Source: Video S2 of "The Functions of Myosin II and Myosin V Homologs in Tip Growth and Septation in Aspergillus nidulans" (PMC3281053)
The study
The authors identify two previously unstudied myosin heavy chain genes in the filamentous fungus Aspergillus nidulans, a myosin II (myoB) and a myosin V (myoE). They delete each gene and tag each protein to learn what it does in living hyphae.

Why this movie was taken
It is part of the basic description of where MyoB is in a living hypha around septation (formation of a cross-wall). MyoB-GFP (green) is the only copy of MyoB, under its own promoter. The strain is apparently LO2390, which also carries histone H1-mCherry in nuclei; no red nuclear signal is evident in the two frames checked. Single panel: Z-stacks of one septation site were rotated in Volocity so that the hypha is seen end-on, in transverse view. The coloured arrows at lower left are the software's orientation axes, not signal. Stacks every 30 s over 26 min; playback 30 X real time. No printed clock or scale bar.

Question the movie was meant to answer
How is MyoB-GFP arranged across the hypha at a septation site, and does that arrangement change over time?

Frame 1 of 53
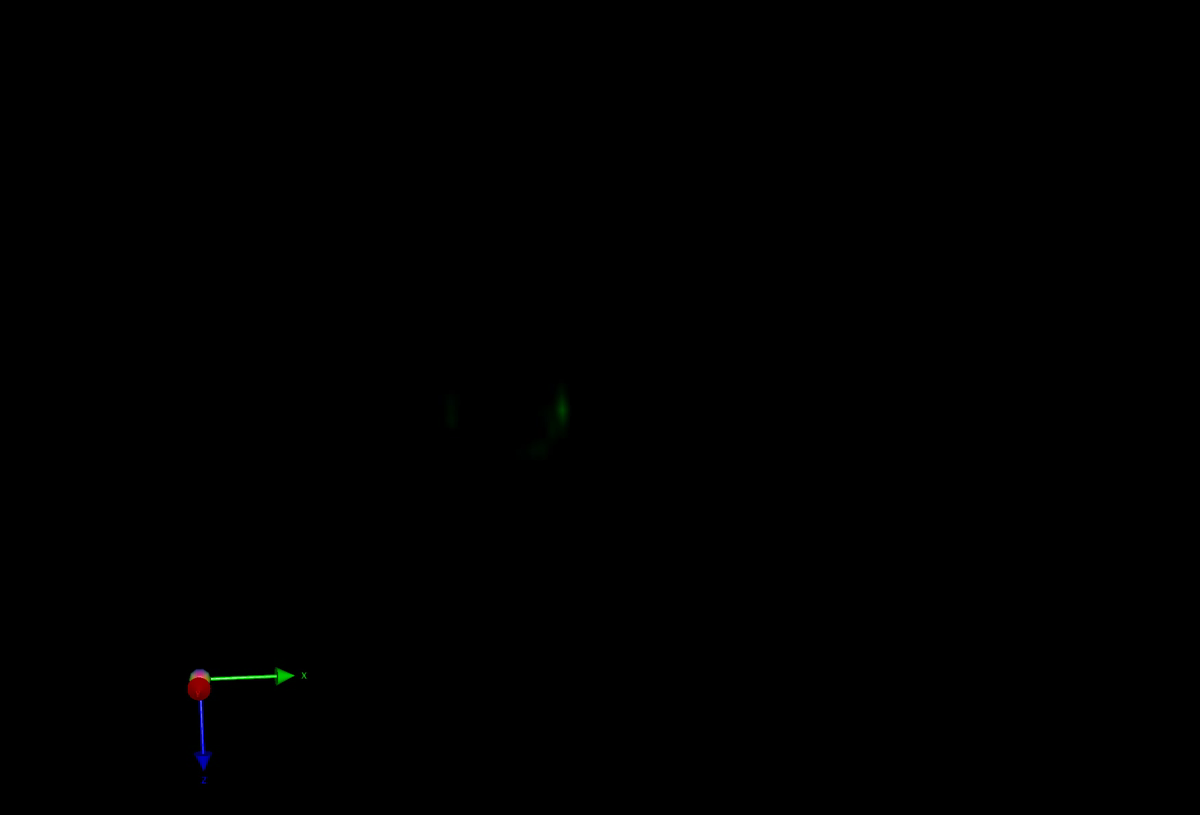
An Aspergillus nidulans hypha is a walled tube of multinucleate compartments, divided by cross-walls called septa. To build one, the hypha assembles a cortical actomyosin ring just beneath the plasma membrane. In fungi generally, formins nucleate the ring's actin filaments, myosin II slides and bundles them, and the ring narrows as chitin and other wall polymers are laid down behind it, usually leaving a small central pore. Because turgor resists furrowing, wall synthesis may supply much of the inward push, with the ring organising and guiding it, as proposed for fission yeast [PMC8471060]. MyoB is the myosin II heavy chain, and MyoB-GFP is its only copy here, so no untagged MyoB is hidden. The rendering shows only concentrated MyoB, however; the dilute cytoplasmic pool visible in the study's side-view Video S1 falls below the display.

At this moment MyoB appears to be in an early stage of recruitment, without a closed ring. It is concentrated in one patch at one flank of the hypha, trailing into a weak arc along the adjoining cortex, with a fainter patch on the opposite flank and no concentrated MyoB between them. These pieces probably mark the circumference of a future ring. The patches' elongation along the optical axis is largely blur, and very thin or dim stretches of MyoB could go undetected.

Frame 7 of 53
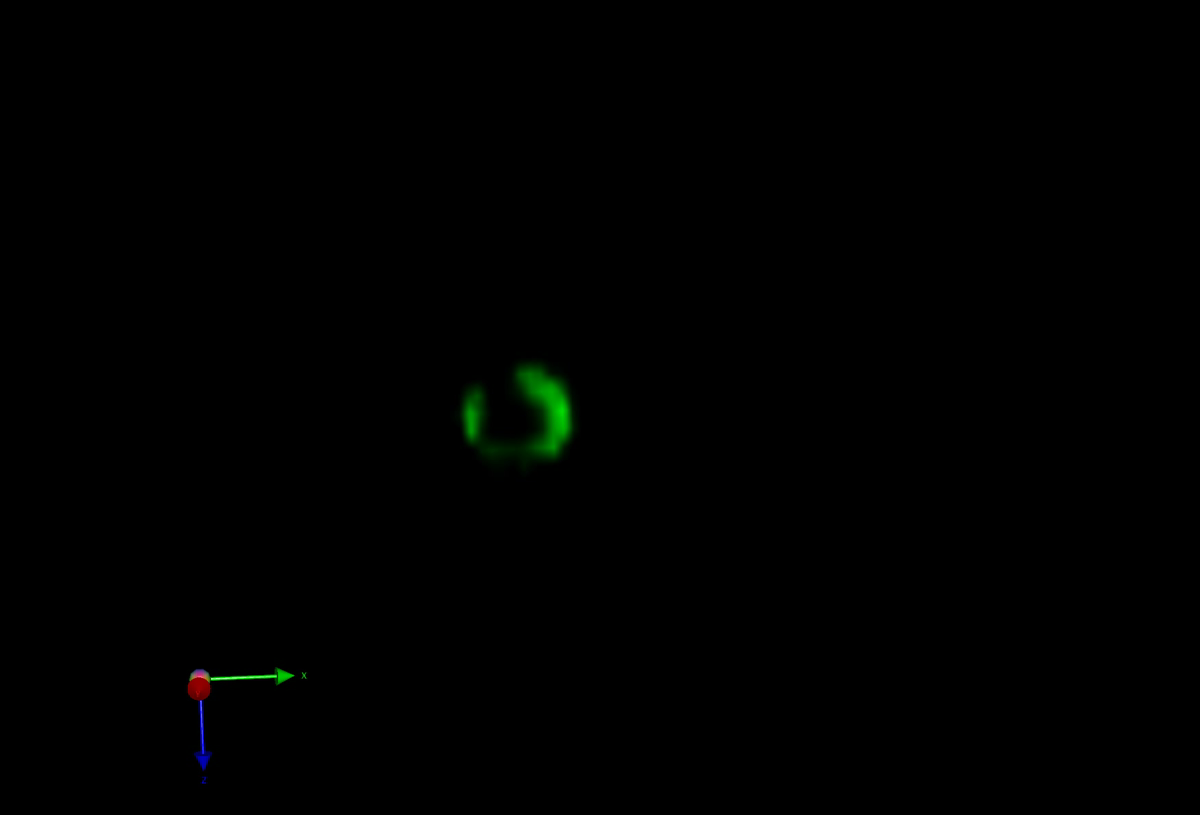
MyoB has gone from sparse, unstable cortical patches to a band spanning about three quarters of the hypha's circumference in about 3 minutes, so this is the assembly phase of the ring. The build-up was not steady. The first patches almost vanished, pieces came and went at several points on the circumference for about two minutes, and then MyoB roughly tripled within the last minute. One place was more lasting: the flank that held the strongest first patch regained MyoB by 1 minute and has kept growing into the thickest arc.

Such speed suggests existing MyoB is being captured from the cytoplasm or nearby cortex, rather than newly made; in the side-view Video S1, cytoplasmic MyoB thins out as septal rings form. The flickering patches are probably MyoB strings seen end-on. In Video S1, strings spread along the hypha gather into the ring, and in Neurospora a cortical actomyosin tangle condenses in the same way [PMC4011870].

Assembly is uneven: one flank carries a thick arc, the opposite flank a thinner one, joined by a weak bridge, with a gap still open on the other side. Any MyoB in the centre is too dilute to show. The flanks sit slightly closer together than the first faint patches did, but that could reflect patches consolidating, so constriction is not yet established.

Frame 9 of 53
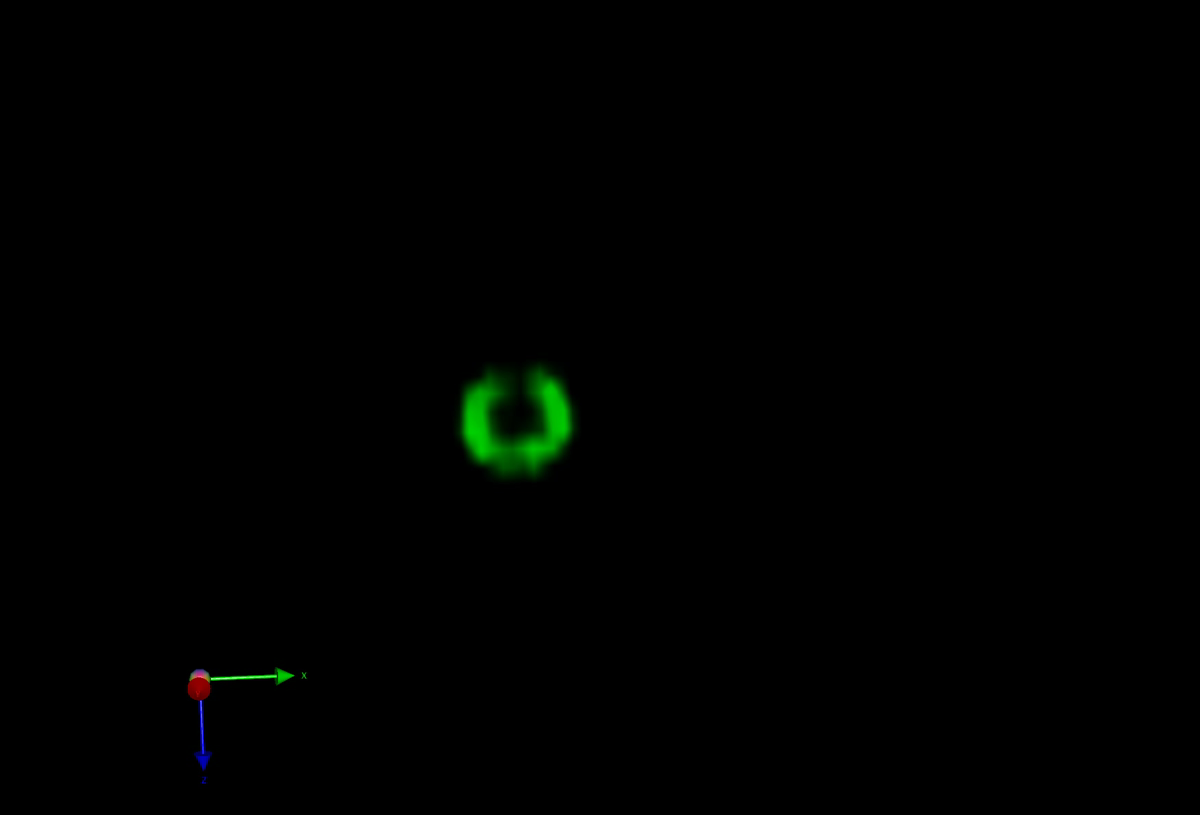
The hypha is still loading MyoB into the ring, and over this minute the supply went mostly to the places that lacked it. The thin flank thickened until it nearly matched the other, mainly in the last 30 seconds. The weak bridge between them first broke up, then refilled more strongly, so MyoB in the ring was still being rearranged as it accumulated. Total signal rose clearly while the thicker arc lost only a little at one end, so sliding of MyoB around the cortex cannot explain the gain alone. Capture of more MyoB from outside the ring, probably on newly organised actin, fits better.

The remaining gap has narrowed to a small opening with weak MyoB on either side. It lies along the optical axis, where blur dilutes signal, so some MyoB may already span it.

The ring's outer width has not changed. The clear centre is smaller because the band thickened inward, so this is filling in and not yet constriction.

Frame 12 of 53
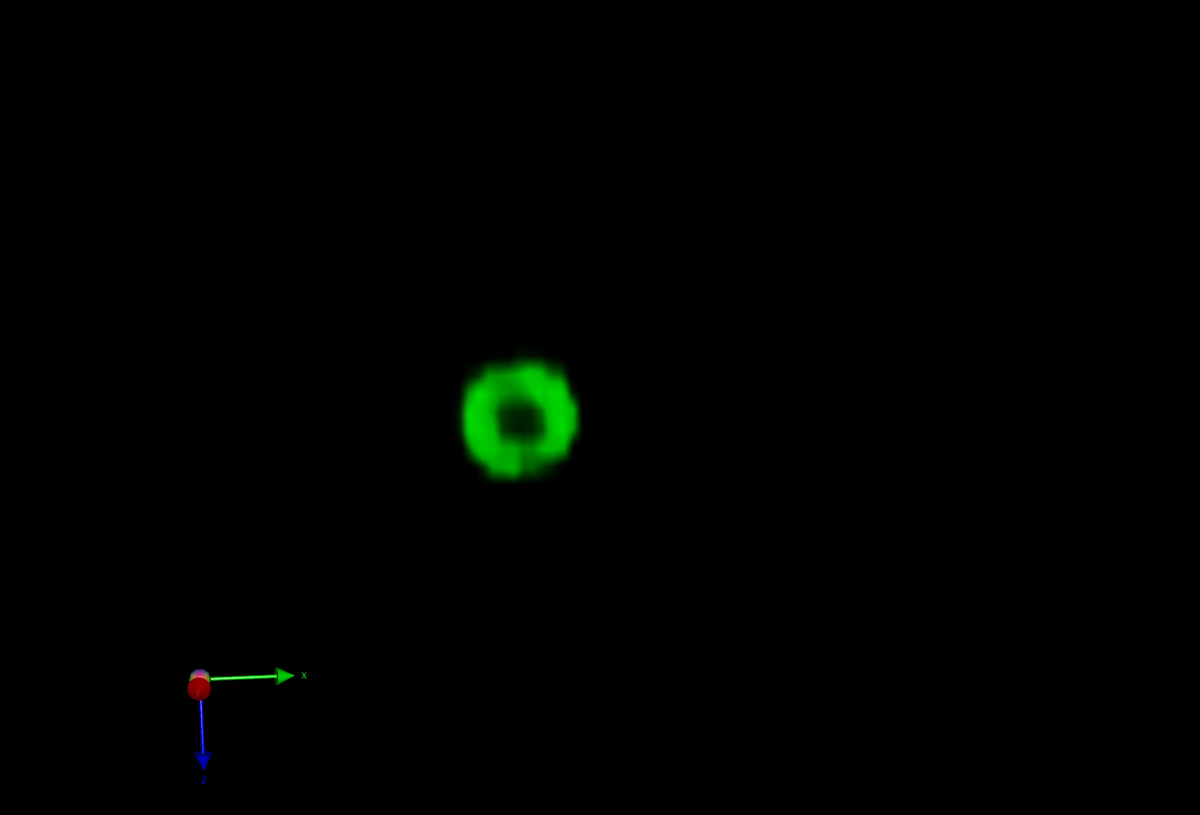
The hypha has now closed its MyoB ring, about 5.5 minutes into the recording, so MyoB forms an unbroken band around the cortex at this resolution. The gap closed mainly from one side: one flank extended and thickened toward it first, a weak bridge appeared by the next minute, and the bridge filled strongly in the last 30 seconds. Local capture of MyoB, perhaps on actin filaments growing or aligning from that flank, would explain this, though actin is unseen.

A closed ring is still not a finished one. On the side opposite the former gap, the weakest stretch shifts from one end of the bridge to the other, so MyoB there is still being redistributed or exchanged.

The ring is not constricting yet. Its outer width is unchanged or slightly larger, while the band thickens inward and shrinks the clear centre. Closure probably matters mechanically, because only a continuous ring can carry tension all the way around. The faint haze in the centre is probably blur from the brighter ring.

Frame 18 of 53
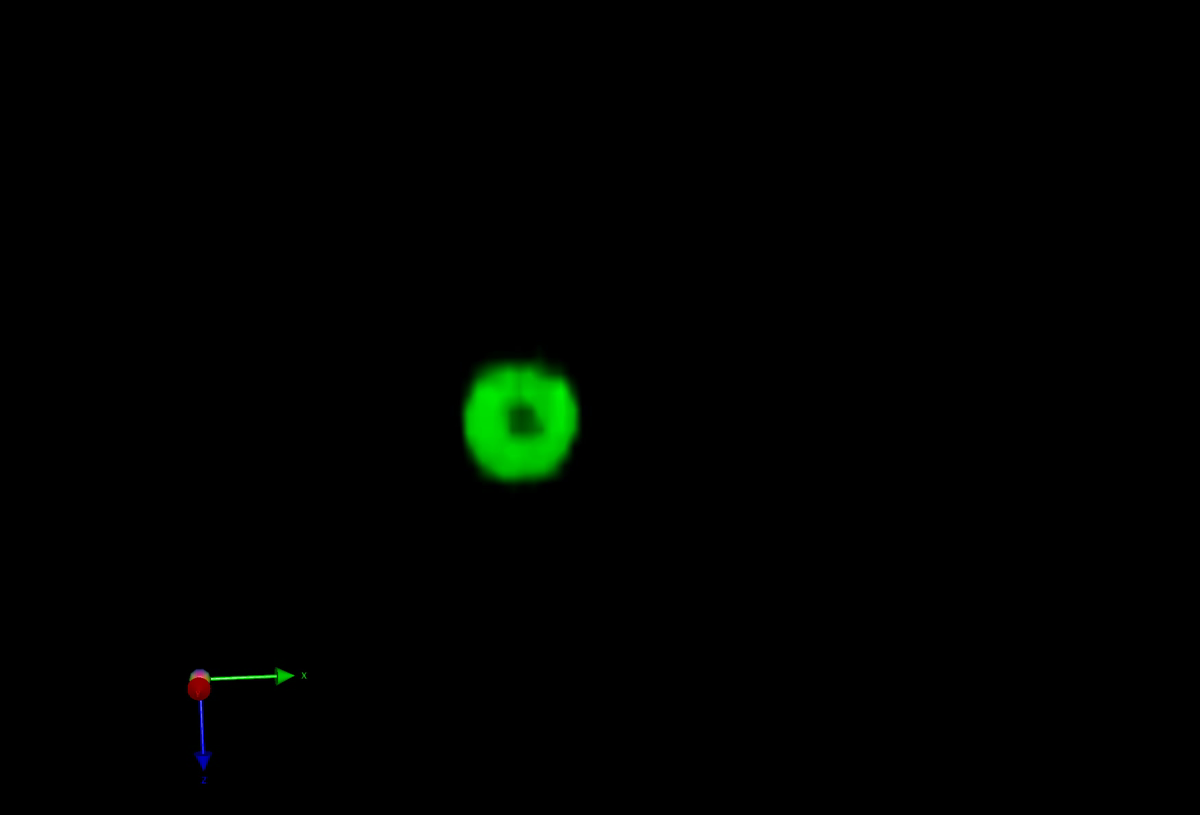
The hypha is now in a maturation phase: it keeps loading MyoB into the closed ring and evens it out, but the ring does not yet shrink. Over these 3 minutes the visible signal rose by about a quarter, and almost all the way around. The weak stretch at one face filled within about 90 seconds and stayed filled, while the opposite face lost some MyoB before regaining it, with a narrow MyoB-poor cleft that shifted and is now only a faint seam. Because the flanks brightened too, new MyoB was probably captured from the cytoplasm or the adjoining cortex; redistribution within the ring alone would not easily do this.

The ring's outer edge has held its position. The clear centre shrank by roughly 70%, fastest over the last 90 seconds, as the band's inner edge advanced. A brighter ring also spreads more blur inward, so this and the stronger central haze do not show that MyoB is moving into the centre. Probably the hypha is building up motor and actin before constriction and wall ingrowth begin.

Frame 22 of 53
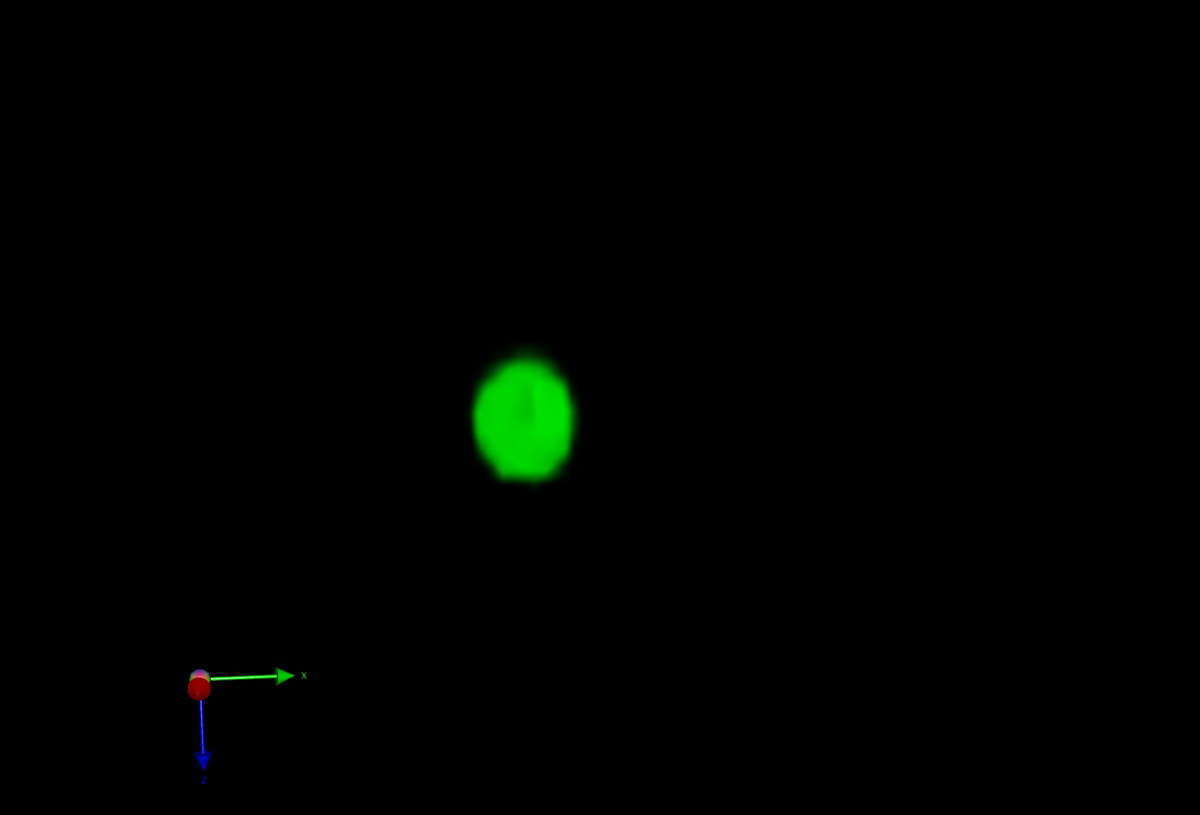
The hypha has probably begun constricting its MyoB ring, about 10 minutes into the recording. For the first minute the outer edge barely moved while the MyoB-poor centre filled in. Over the next minute both flanks moved inward, narrowing the ring by roughly a tenth. This is the first sustained loss of outer width, and because the hyphal wall is rigid, the ring is presumably pulling away from it as plasma membrane and new septal wall follow, though neither is labelled. The delay after closure fits a ring that loads motor and becomes continuous before it shrinks.

Narrowing shows only across the flanks. The ring's height along the optical axis is nearly unchanged, so either constriction is uneven or, more likely, axial blur hides it.

The near-solid appearance does not establish a MyoB disc or a sealed septum: a thick, bright ring with a small opening would blur shut. A faint, off-centre weak spot remains.

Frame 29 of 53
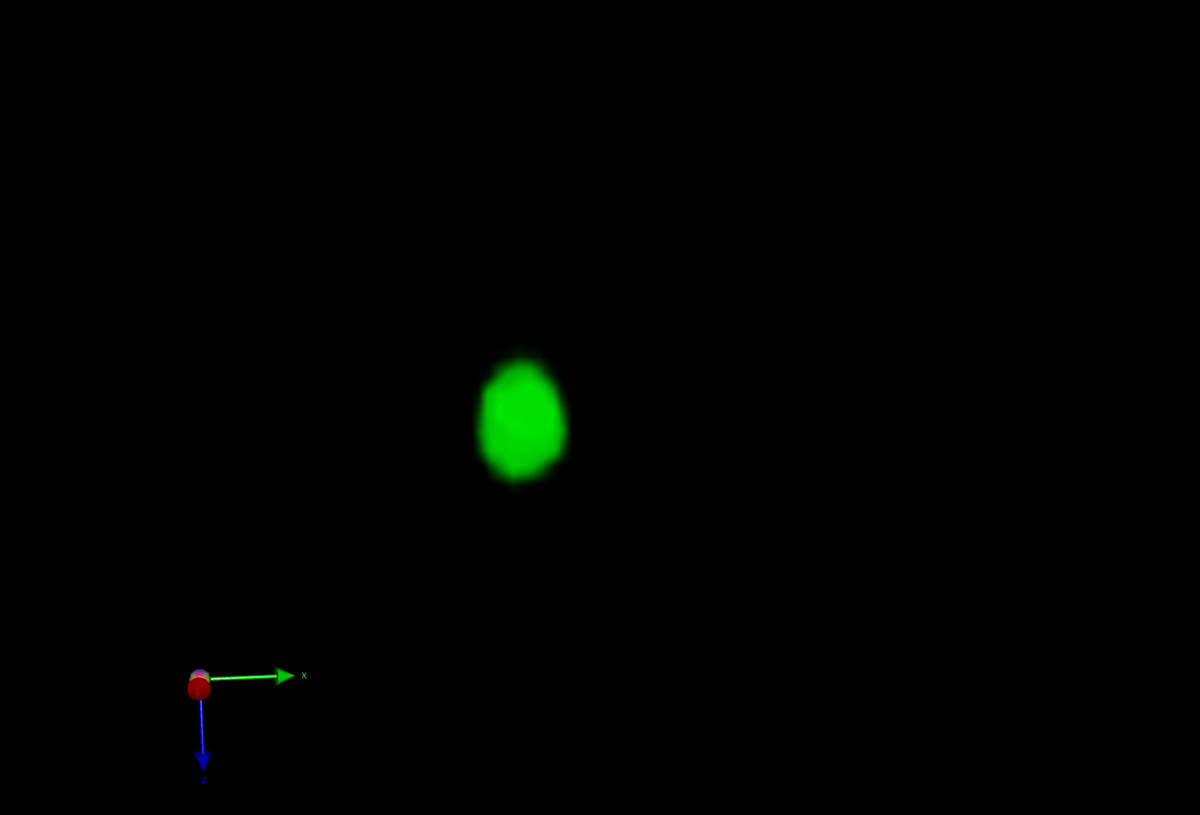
The hypha is now clearly constricting its MyoB ring, about 14 minutes in, which strengthens the earlier tentative reading. The narrowing came in a step: the ring held its width for the first minute, both flanks moved inward over the next minute or so, and the width then changed little to the end. Together the flanks gave up a little over another tenth, by similar amounts. Such slow, halting shrinkage fits a ring whose inward travel is paced by wall synthesis against turgor rather than by motor speed alone, though neither wall nor turgor is measured here.

MyoB stays dense as the ring narrows, and the weak off-centre spot has disappeared. The ring's brightness sits at the display's upper limit, though, so the frames cannot show whether motor is being packed into a shorter circumference, newly captured, or lost. The total visible signal fell by about a fifth, in step with the ring's area. The opening is probably now too small to resolve, so its loss does not show a sealed pore.

One face alternated between blunt and tapered from one stack to the next, and overall axial height is almost unchanged, so constriction along the optical axis is not yet established.

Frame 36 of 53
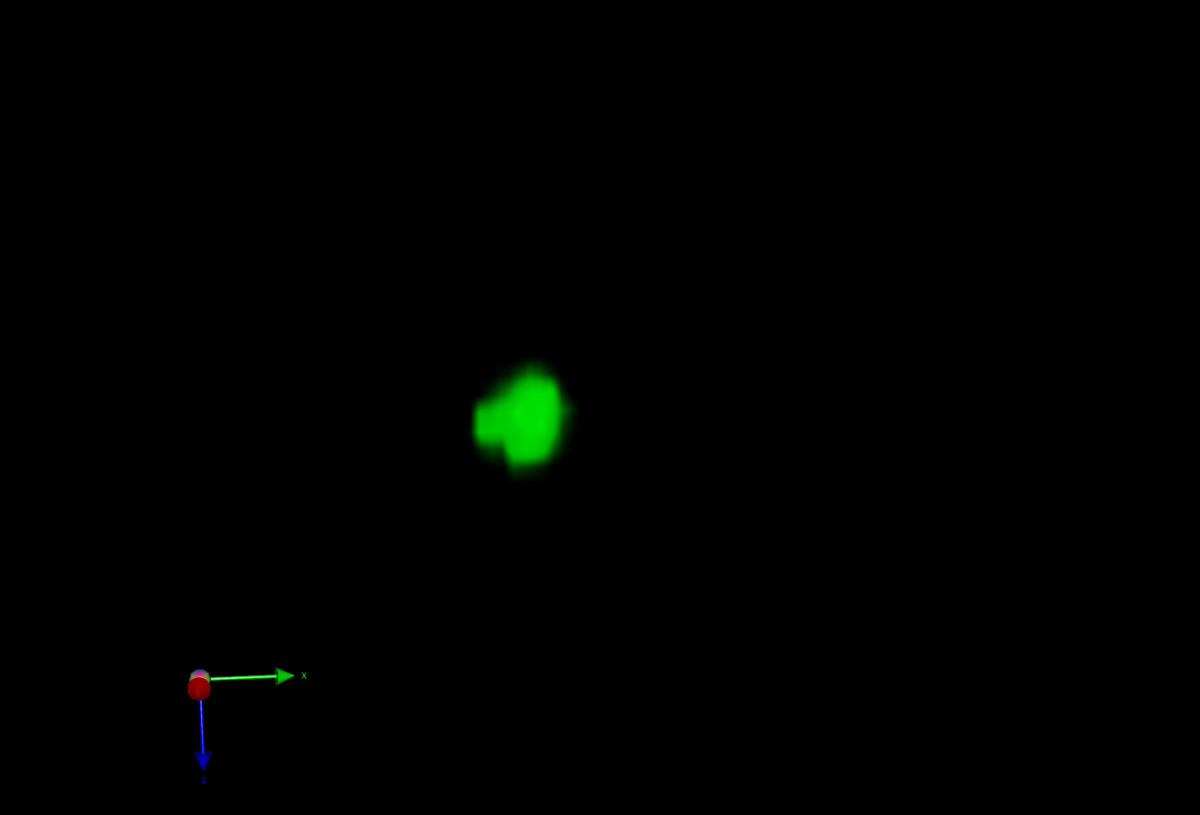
The hypha is still constricting its main MyoB ring, now about 17.5 minutes in, but some MyoB now lies outside it. For the first 2 minutes the MyoB outline widened rather than narrowed, because a bulge grew out on one flank while visible signal rose slightly. Constriction then resumed: over the last 1.5 minutes the dense core pulled away from that bulge, ending roughly a fifth narrower than at the start of the interval. It also shortened by about a fifth along the optical axis, mostly toward the end, the first clear sign of constriction in that direction. The core retreated almost entirely from the bulging flank, suggesting off-centre closure.

The bulge became a thin arc separated from the core by a dim gap, then refilled into a lobe within 30 seconds. A small spot also appeared briefly at the opposite flank. Both lie out near the radius the ring had before it narrowed, so this MyoB is probably at the lateral cortex. Because the end-on view collapses the hypha's length, these are probably strings beside the septum: in the side-view Video S1, MyoB strings reach along the hypha from shrinking septa. Fission yeast rings similarly expel actomyosin bundles as they contract [PMC5077295]. Shedding is therefore likely, though new capture at the cortex is not excluded.

